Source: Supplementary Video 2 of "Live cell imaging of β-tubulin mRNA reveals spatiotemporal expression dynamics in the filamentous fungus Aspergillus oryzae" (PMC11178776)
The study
The authors image microtubules and the mRNA encoding β-tubulin in living hyphae of the yellow koji mold A. oryzae, whose hyphae are multicellular and multinuclear, to ask when and where tubulin is made.

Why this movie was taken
It is part of the basic description of microtubules, before any mRNA imaging. Three movies cover the basal, middle and apical regions of the hypha; this one is the middle region, an enlarged crop of a larger field. Green is EGFP fused to the N-terminus of the α-tubulin AtuA, and reports tubulin. Nuclei were also labelled in the study (mCherry-NLS, magenta), but only green is visible in the frames supplied. No drug treatment is mentioned for this movie. The cells were grown in CD medium at 30°C for 20 h and imaged on a THUNDER Imager with computational clearing. Single panel; one image every 2 s; the printed clock runs from 00:00 to 00:28 (min:s). Scale bar 3 µm.

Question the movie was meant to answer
How are microtubules arranged in the middle region of the hypha, and do they change over about half a minute; if so, where and how?

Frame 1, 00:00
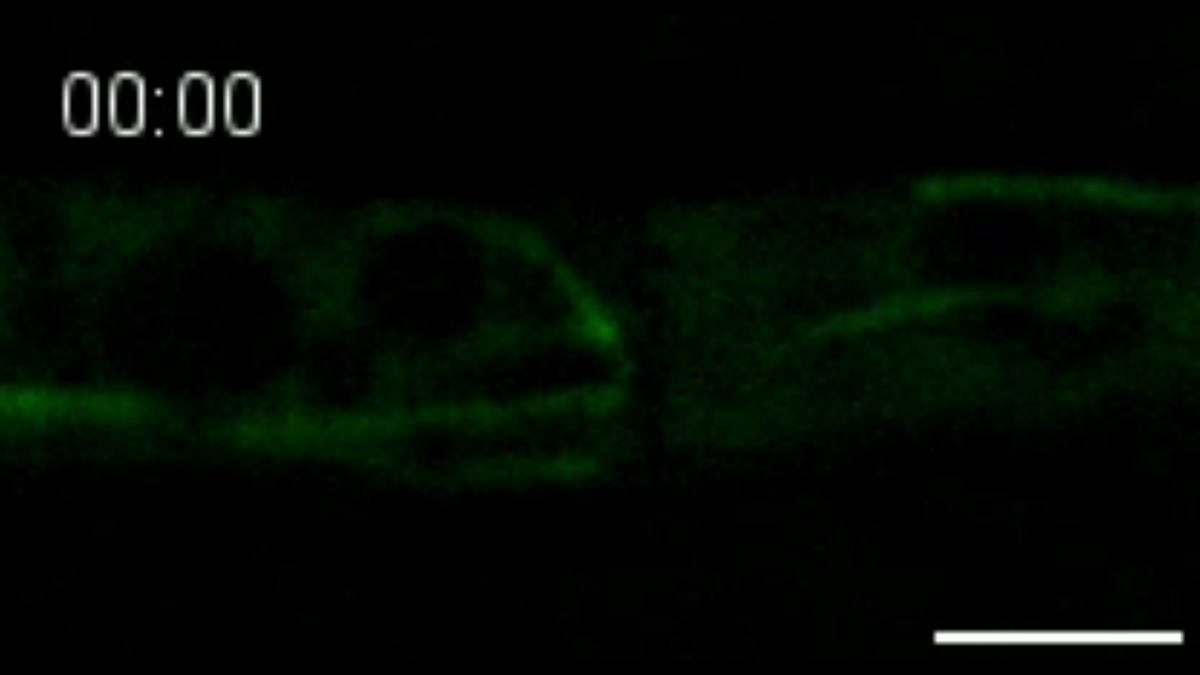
This is a middle stretch of an A. oryzae hypha, about 3.5 µm wide, where a cross-wall (septum) separates two multinucleate compartments. Septa in this fungus normally have a central pore that lets cytoplasm pass between compartments. EGFP-AtuA enters αβ-tubulin dimers, so it reports both polymer, as filaments, and unassembled tubulin, as cytoplasmic haze. Microtubules serve as tracks for motors carrying vesicles, endosomes and nuclei; they grow and shrink mainly at their plus ends. In A. nidulans they are nucleated at spindle pole bodies and also at septa. The movie asks whether this array changes within half a minute.

At the start the array looks interphase-like: long filaments run mostly along the hypha, and no spindle is evident. The septum shows as a thin tubulin-poor gap. In one compartment, a curved filament and a straighter one converge on the septum near its middle, and another ends near its edge. The curved one is brightest at the septum, which could mean bundling, a nucleation site or captured plus ends; one frame cannot give polarity. Across the septum, two filaments, one cortical and one deeper, stop short of it in this focal plane. The filaments skirt rounded tubulin-free bodies, probably vacuoles or nuclei.

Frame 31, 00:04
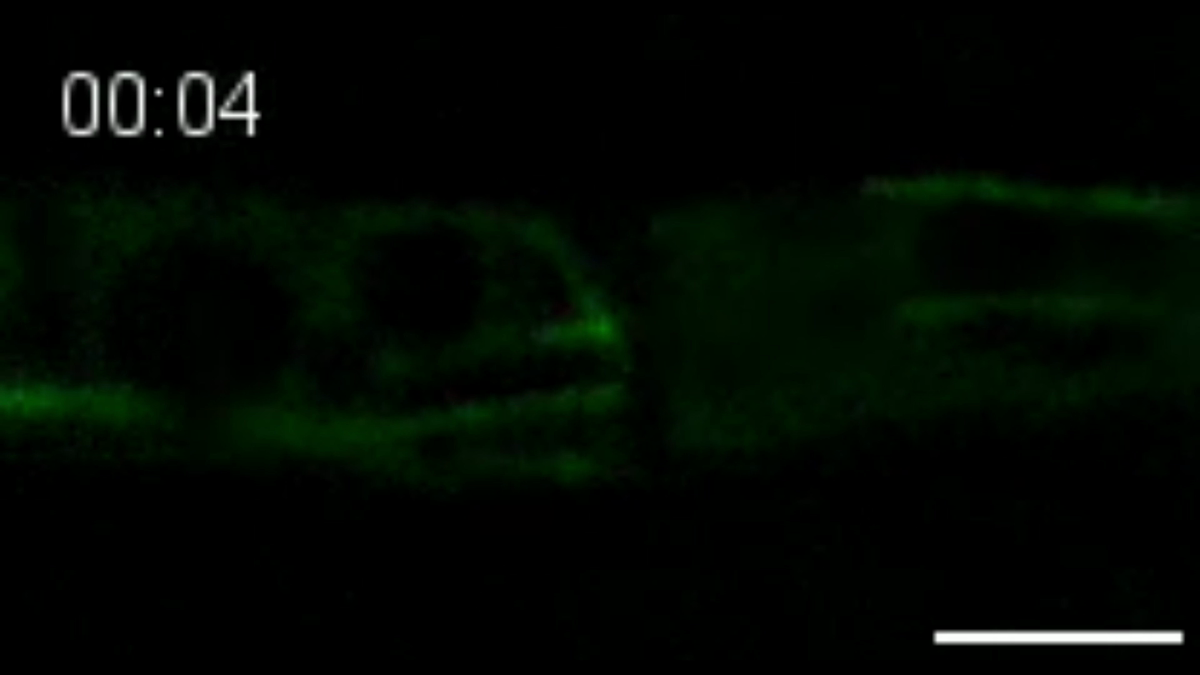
Individual microtubules are already changing length within 4 s, and two neighbours in the same cytoplasm do opposite things, as expected of dynamic instability. In the compartment beyond the septum, the cortical filament extends about 0.6 µm toward the septum over both intervals, roughly 9 µm/min. The deeper filament's septum-facing end withdraws about 1.2 µm, slightly in the first 2 s and mostly in the next 2 s. This fits a switch to rapid depolymerisation, though tilting out of focus or sliding could contribute. Because both ends are so active, they are probably plus ends pointing toward the septum.

In the other compartment the filaments reaching the septum largely hold their positions, so those contacts may be more stable. At the bright septal spot, a short segment about 1 µm long becomes clearer beside the curved filament. It may be new growth from or to the septum, or the faint strand already there coming into focus; its polarity is unresolved.

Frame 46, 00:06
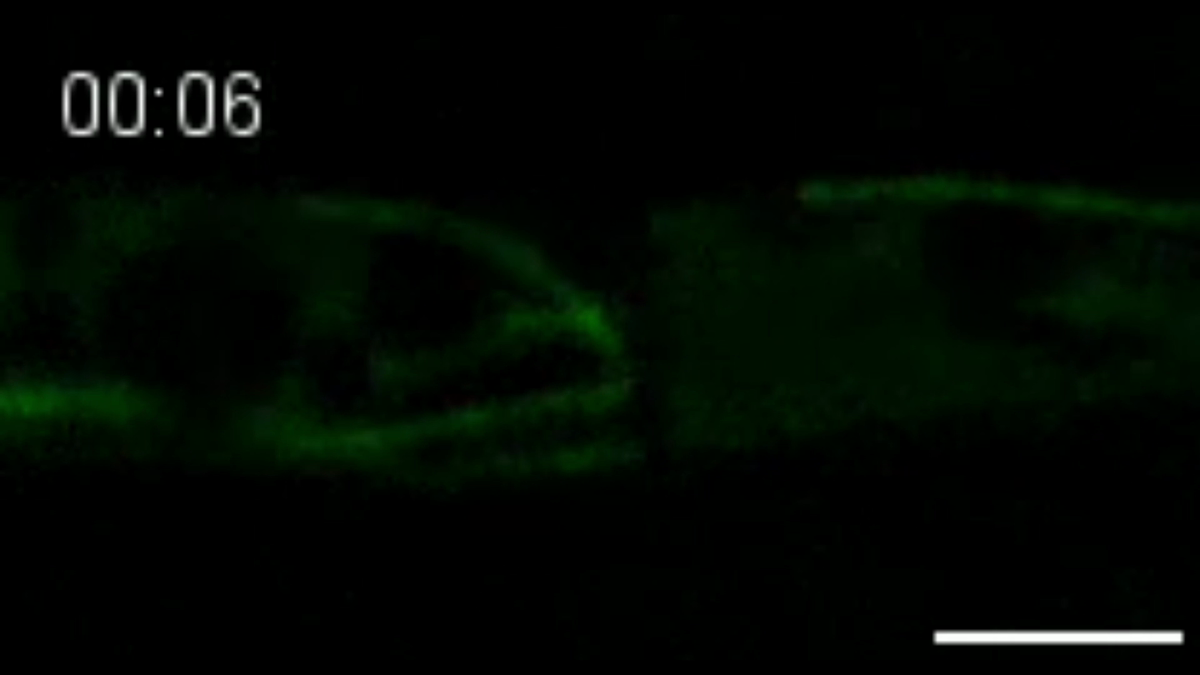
The cortical microtubule beyond the septum keeps growing while its deeper neighbour keeps shortening, so their opposite behaviours last beyond one interval. The cortical tip advances about 0.8 µm in 2 s, making its average since the start roughly 14 µm/min, within the 7–16 µm/min reported for plus-end comets in A. nidulans under different conditions (PMC3967960). The deeper filament's septum-facing end withdraws about another 1.5 µm, leaving a faint, blurred remnant; this supports depolymerisation, though tilting out of focus may exaggerate the loss.

In the other compartment, the curved microtubule stays anchored at the septal spot while its bowed shaft straightens and its far end emerges from the haze about 0.6 µm farther along the cortex. Straightening alone would push the end outward, but the shaft also seems longer, so it is probably growing away from the septum unless more of it has come into focus. Motors or cytoplasmic movement may bend it. The short segment now runs farther from the septal spot, aligned with the fainter strand, while the edge filament reaches closer to the septum. Either could be polymerisation or filament coming into focus.

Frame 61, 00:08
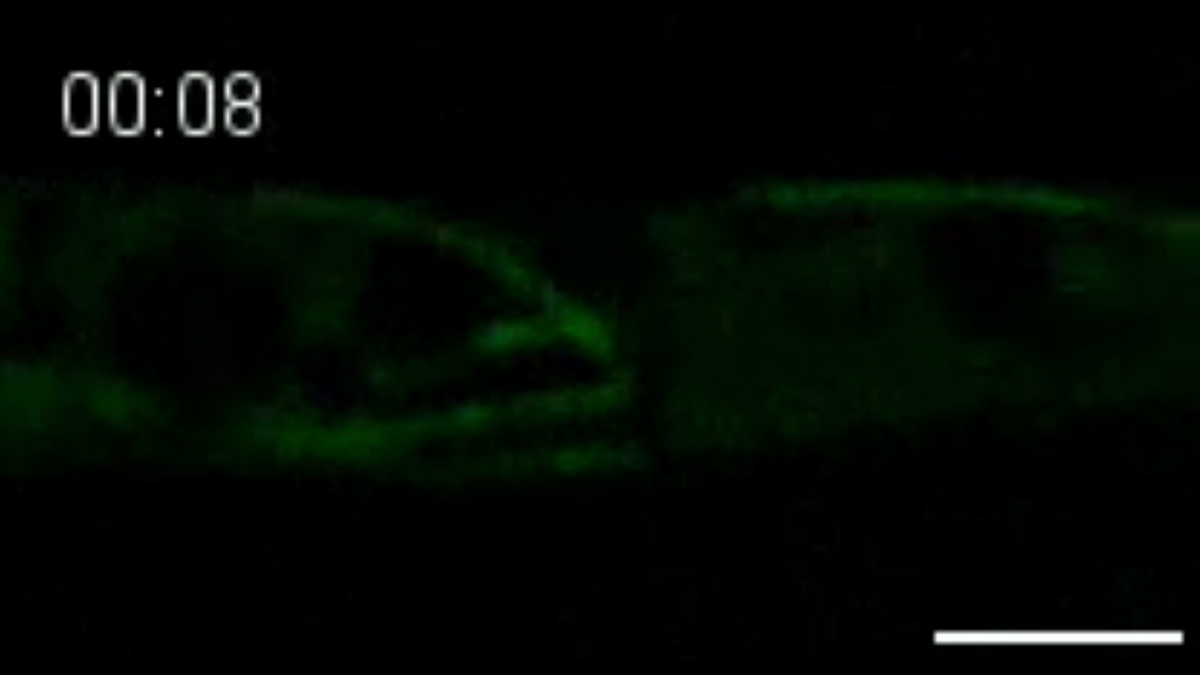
The cortical microtubule beyond the septum keeps moving toward it, and part of this is probably sliding of the whole filament. Its bright tip advances about 0.5 µm in 2 s, with a fainter stretch slightly ahead, for an average near 14 µm/min since the start. Bright and dim marks along its shaft also shift about 0.35 µm the same way, although they had stayed put during the first 4 s. Motors could therefore be carrying the filament while its end still grows. The shaft also dims farther from the septum, where it may dip out of focus. The deeper neighbour is now only a faint patch, consistent with near-complete disassembly or loss from the focal plane.

In the other compartment, the curved microtubule's far end extends about 0.6 µm more along the cortex, roughly 18 µm/min, with its septal end in place, so elongation away from the septum continues. The straight and edge filaments keep their septal ends over this interval. The short segment brightens at its far end and forms a clearer fork with the curved filament, but does not clearly lengthen. Farther from the septum, a once-sharp filament turns diffuse, through either defocus or disassembly.

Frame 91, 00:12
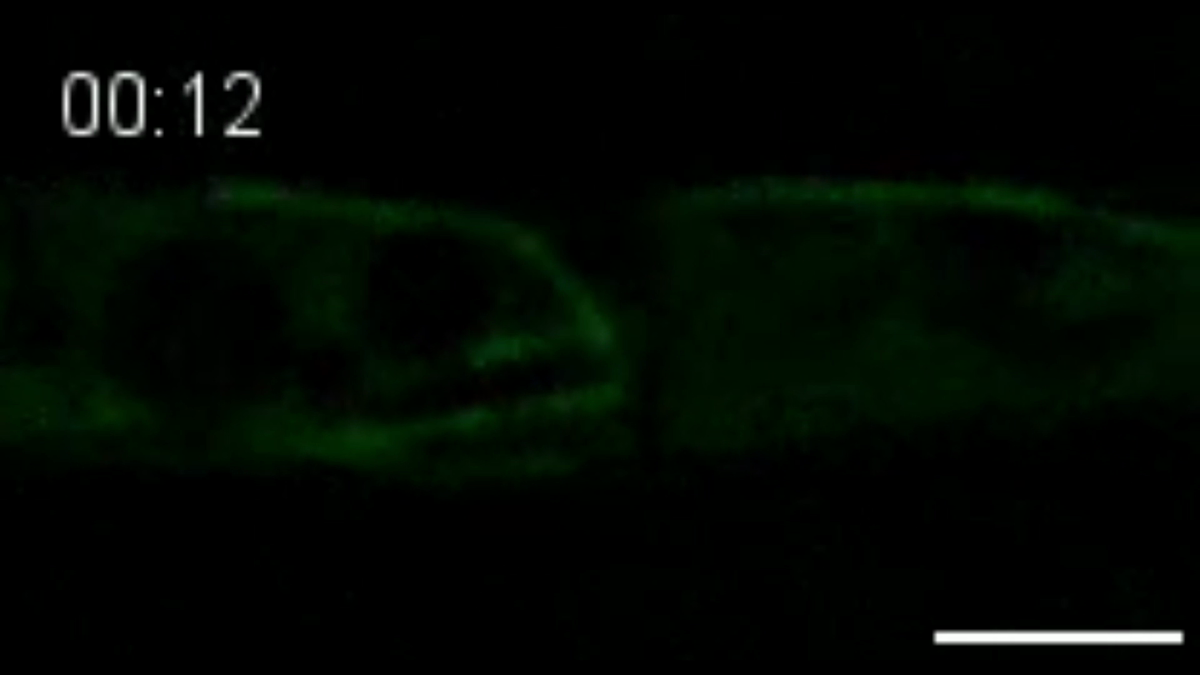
Microtubule behaviour now differs from filament to filament at the septum. Beyond it, the cortical microtubule's tip advances about 0.9 µm in 2 s, to within half a micrometre of the cross-wall; over the next 2 s its leading stretch dims and only a faint trace reaches the wall. Its advance has therefore stalled at or just short of the wall, and the dimming could mean tilting or early loss of its end. The rear of its bright stretch also shifts toward the septum, which modestly favours some sliding, though focus could mimic this.

In the other compartment, the curved microtubule first straightens and extends about 0.5 µm, then bows out against the cortex while its far end nearly stalls and its septal end stays in place. Its shaft still seems to lengthen slightly as it bows, so growth between two resisted ends could buckle it; motor-driven pushing or pressure from the tubulin-free body it skirts are other possibilities. As it bows, the fork with the short segment opens and the septal spot dims, suggesting that overlapping filaments made much of that brightness.

The edge filament's visible septal end retreats about 0.8 µm, by shortening or by leaving focus, so that contact was temporary; the straight filament's contact persists.

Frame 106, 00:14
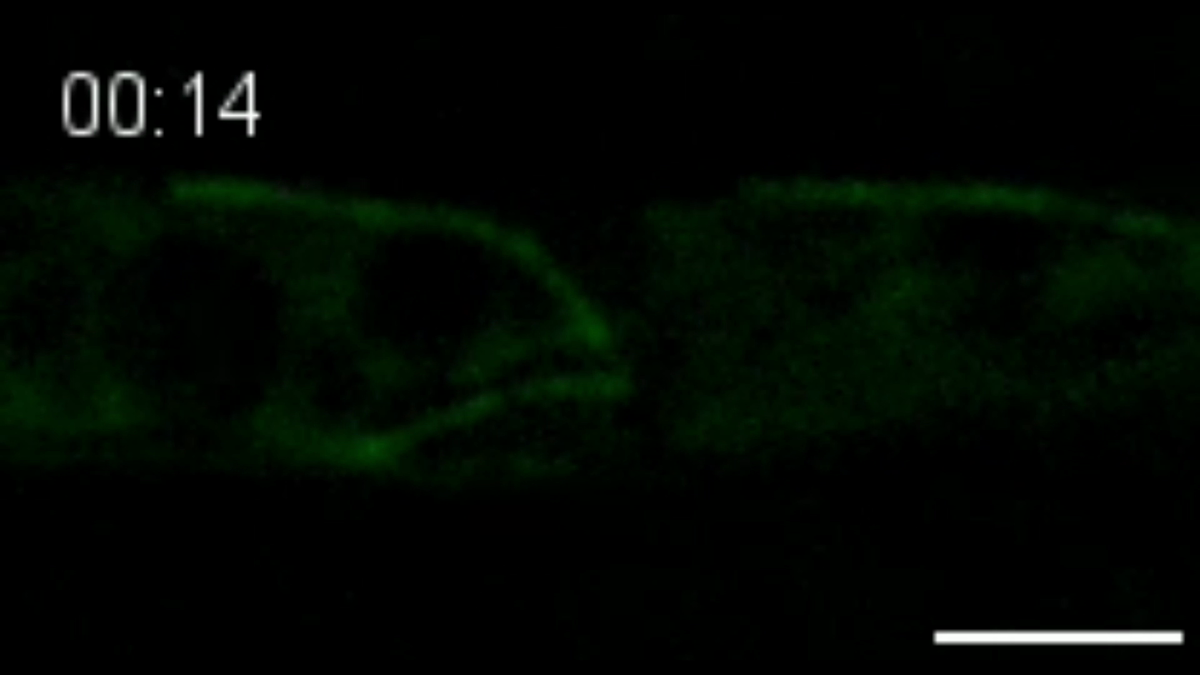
The cortical microtubule beyond the septum has apparently switched from growth to shrinkage soon after nearing the cross-wall. Its dimmed leading stretch is lost and its visible end now lies about 1 µm short of the wall, with only haze between. Marks along the remaining shaft largely stay put, which argues against the whole filament sliding back. Contact with the wall may have triggered catastrophe, as at cell ends in other fungi, but the tip leaving focus could look similar.

In the other compartment, the curved microtubule keeps its septal end in place while its far end speeds up again, extending about 0.5 µm along the cortex, roughly 14 µm/min. Extension in the same direction since about 00:06 makes a focus change a poorer explanation and favours a distal plus end and a minus end held near the septum, where it may have been nucleated.

The straight microtubule also keeps its septal contact but now arches, so it too is probably being pushed or bent by motors or moving cytoplasm. The short segment and the edge filament fade to faint traces, through disassembly or defocus.

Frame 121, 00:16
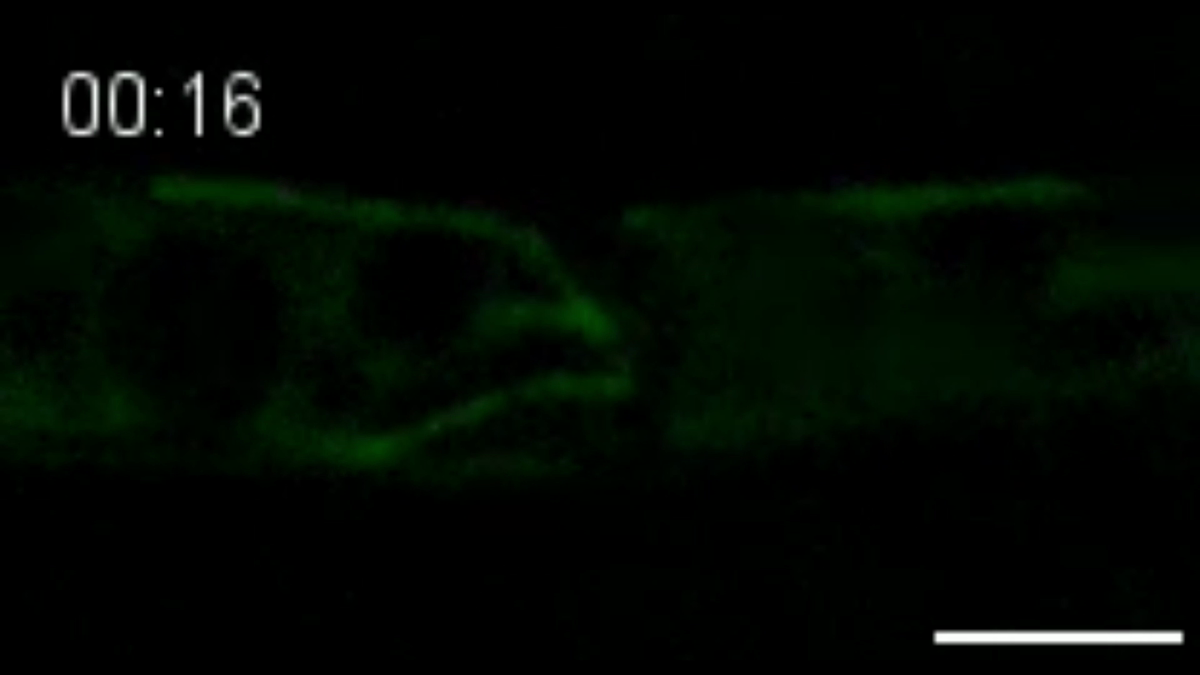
The cortical microtubule beyond the septum keeps withdrawing: its bright septum-facing end retreats about 1 µm more in 2 s, roughly 30 µm/min. That could be continued shrinkage after catastrophe. However, the remaining shaft also changes slope and disappears at its far side, where it had run on out of view, while a broad, blurred filament appears deeper in the cytoplasm there. The distal shaft may have swung away from the cortex or broken, or the focal plane may now cut through different filaments, so shrinkage is not the only explanation. A small tubulin spot sits where the cortex meets the septum; it could be a remnant, a captured end or a different filament.

In the other compartment, the curved microtubule's far end advances about another 0.25 µm, slower than before, while its septal part bends into a sharper angle, so it is probably still under load. The short segment is clear again, about 1.4 µm long, and rejoins the brightened septal spot. Regrowth that fast is unlikely, so its earlier fading was probably defocus rather than disassembly. The straight microtubule keeps its septal contact.

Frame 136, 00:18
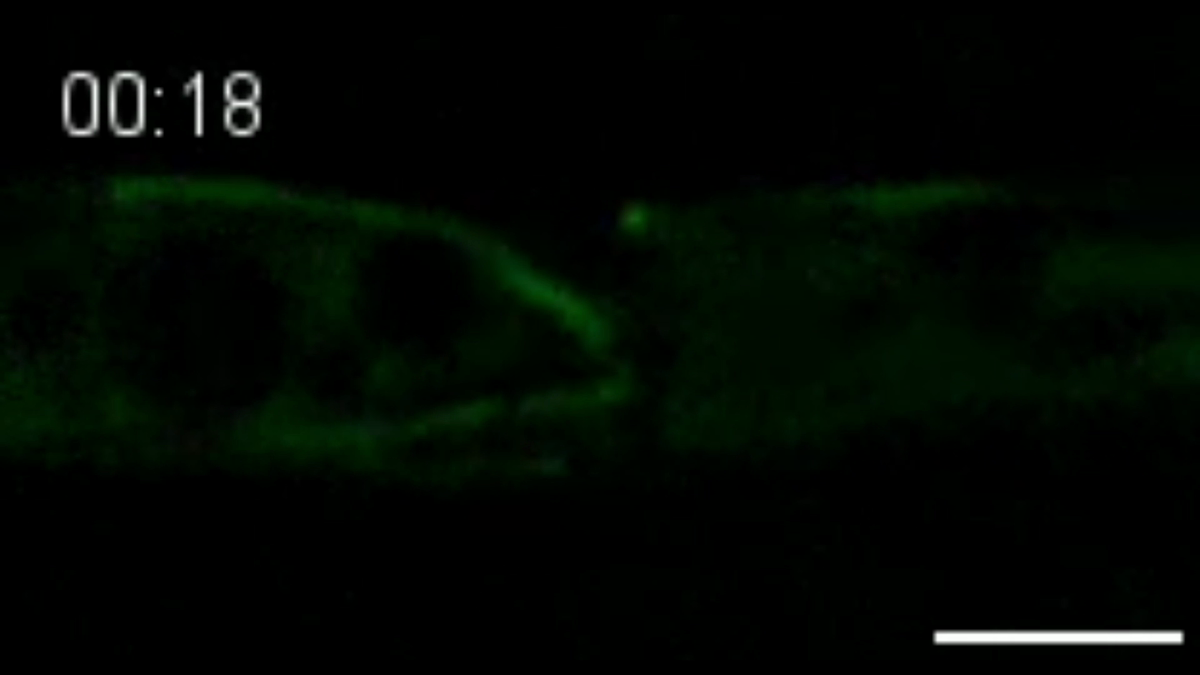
The curved microtubule keeps its septal end in place while its far end extends about 0.5 µm along the cortex, again near 15 µm/min. This renewed growth strengthens the case for a distal plus end and a minus end held near the septum. Its septal part also straightens and brightens over about 1.5 µm just as the short segment, similar in length, vanishes from the fork. The segment has probably swung or zippered onto the curved filament to form a bundle, although a focus shift could produce the same exchange.

The straight microtubule's arch flattens with its septal contact intact, so its bending is reversible; a narrow gap in its shaft could be a break or local defocus.

Beyond the septum, the cortical filament now loses about 1 µm from its far side, while its septum-facing end barely moves. Simple catastrophe at the septum-facing tip therefore explains less than I suggested; defocus or a severed fragment is plausible. The corner spot brightens and becomes compact, perhaps a captured end or a filament seen end-on.

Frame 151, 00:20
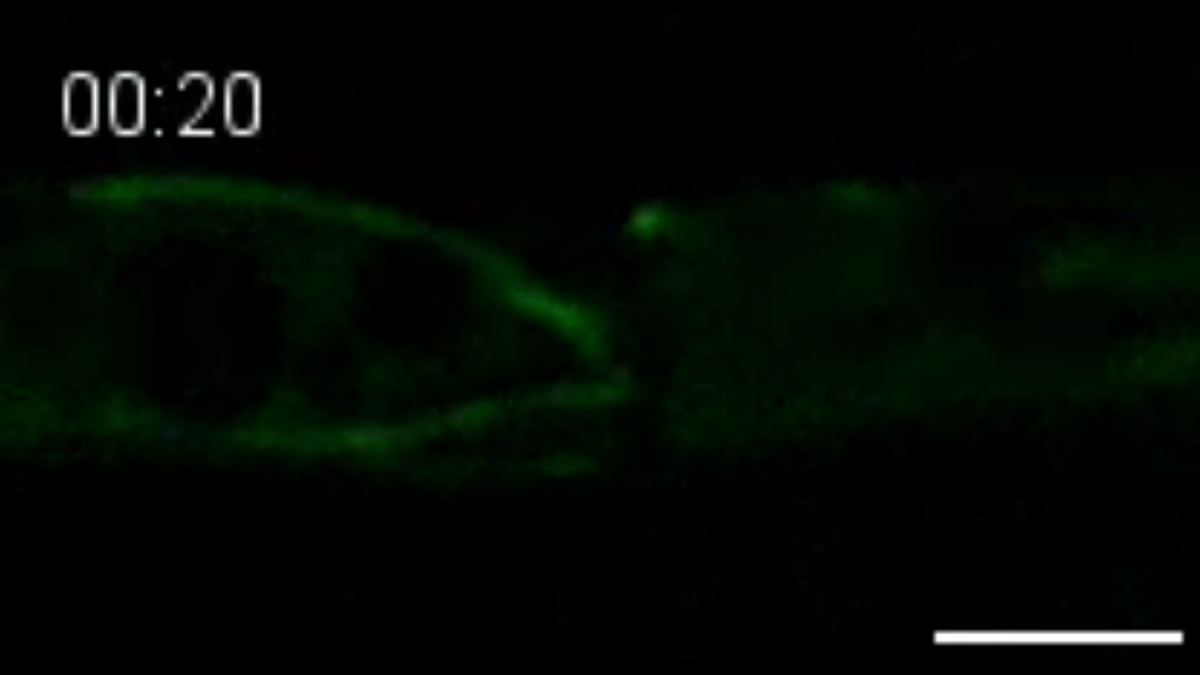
The curved microtubule keeps elongating away from the septum: its far end advances about 0.4 µm along the cortex, for an average near 12 µm/min since 00:06. Marks along its cortical shaft have stayed in place as the end moved on, so tubulin is probably being added at that end rather than the filament sliding. Such sustained extension with the septal end in place further supports a distal plus end and a minus end held near the septum. Its bright septal stretch persists without the short segment reappearing, which fits the proposed bundling, while its last portion bends more sharply toward the wall, so it is probably still under load.

The straight microtubule is continuous again, so its gap was probably local defocus rather than a break. The edge filament's end moves about 0.4 µm back toward the septum, perhaps by regrowth, though it is faint.

Beyond the septum, the cortical remnant loses about another 1 µm from its far side while its near end barely moves. One-sided shortening of a severed fragment fits, as does progressive tilting out of focus. The corner spot persists and lengthens slightly along the cortex, so it may be the end of a short or tilted filament.

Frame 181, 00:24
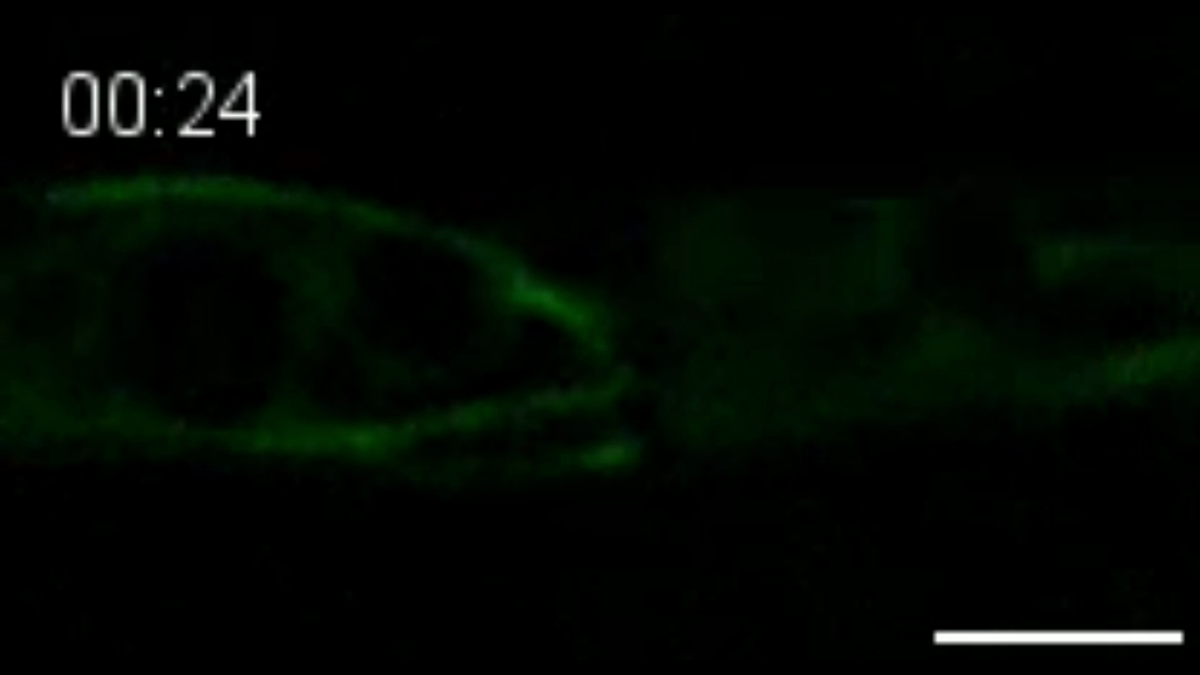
The edge microtubule's visible end reaches the septum again and apparently stops there. Its end brightens and advances about 0.5 µm in the first 2 s, roughly 15 µm/min, then holds level with the cross-wall. After its earlier retreat, this fits rescue and regrowth of a plus end pointing at the septum. However, the stretch just behind dims as the end brightens, which simple growth would not cause, so refocusing or sliding of a short filament may contribute. If it is growth, filaments in this compartment have mixed polarity, with the curved one probably growing away from the septum.

The curved microtubule's far end gains only about 0.3 µm over 4 s, near 5 µm/min, so its elongation has slowed. Its bright septal stretch now shows a step-like kink, as expected if two filaments overlap there. The straight microtubule keeps its septal contact.

Beyond the septum, the cortical remnant is lost into the haze within 2 s and the corner spot dims, then vanishes, so the spot was not a lasting anchor; disassembly or loss from focus remains possible. Deeper in that compartment, a filament becomes clearer, by growth or by entering focus.

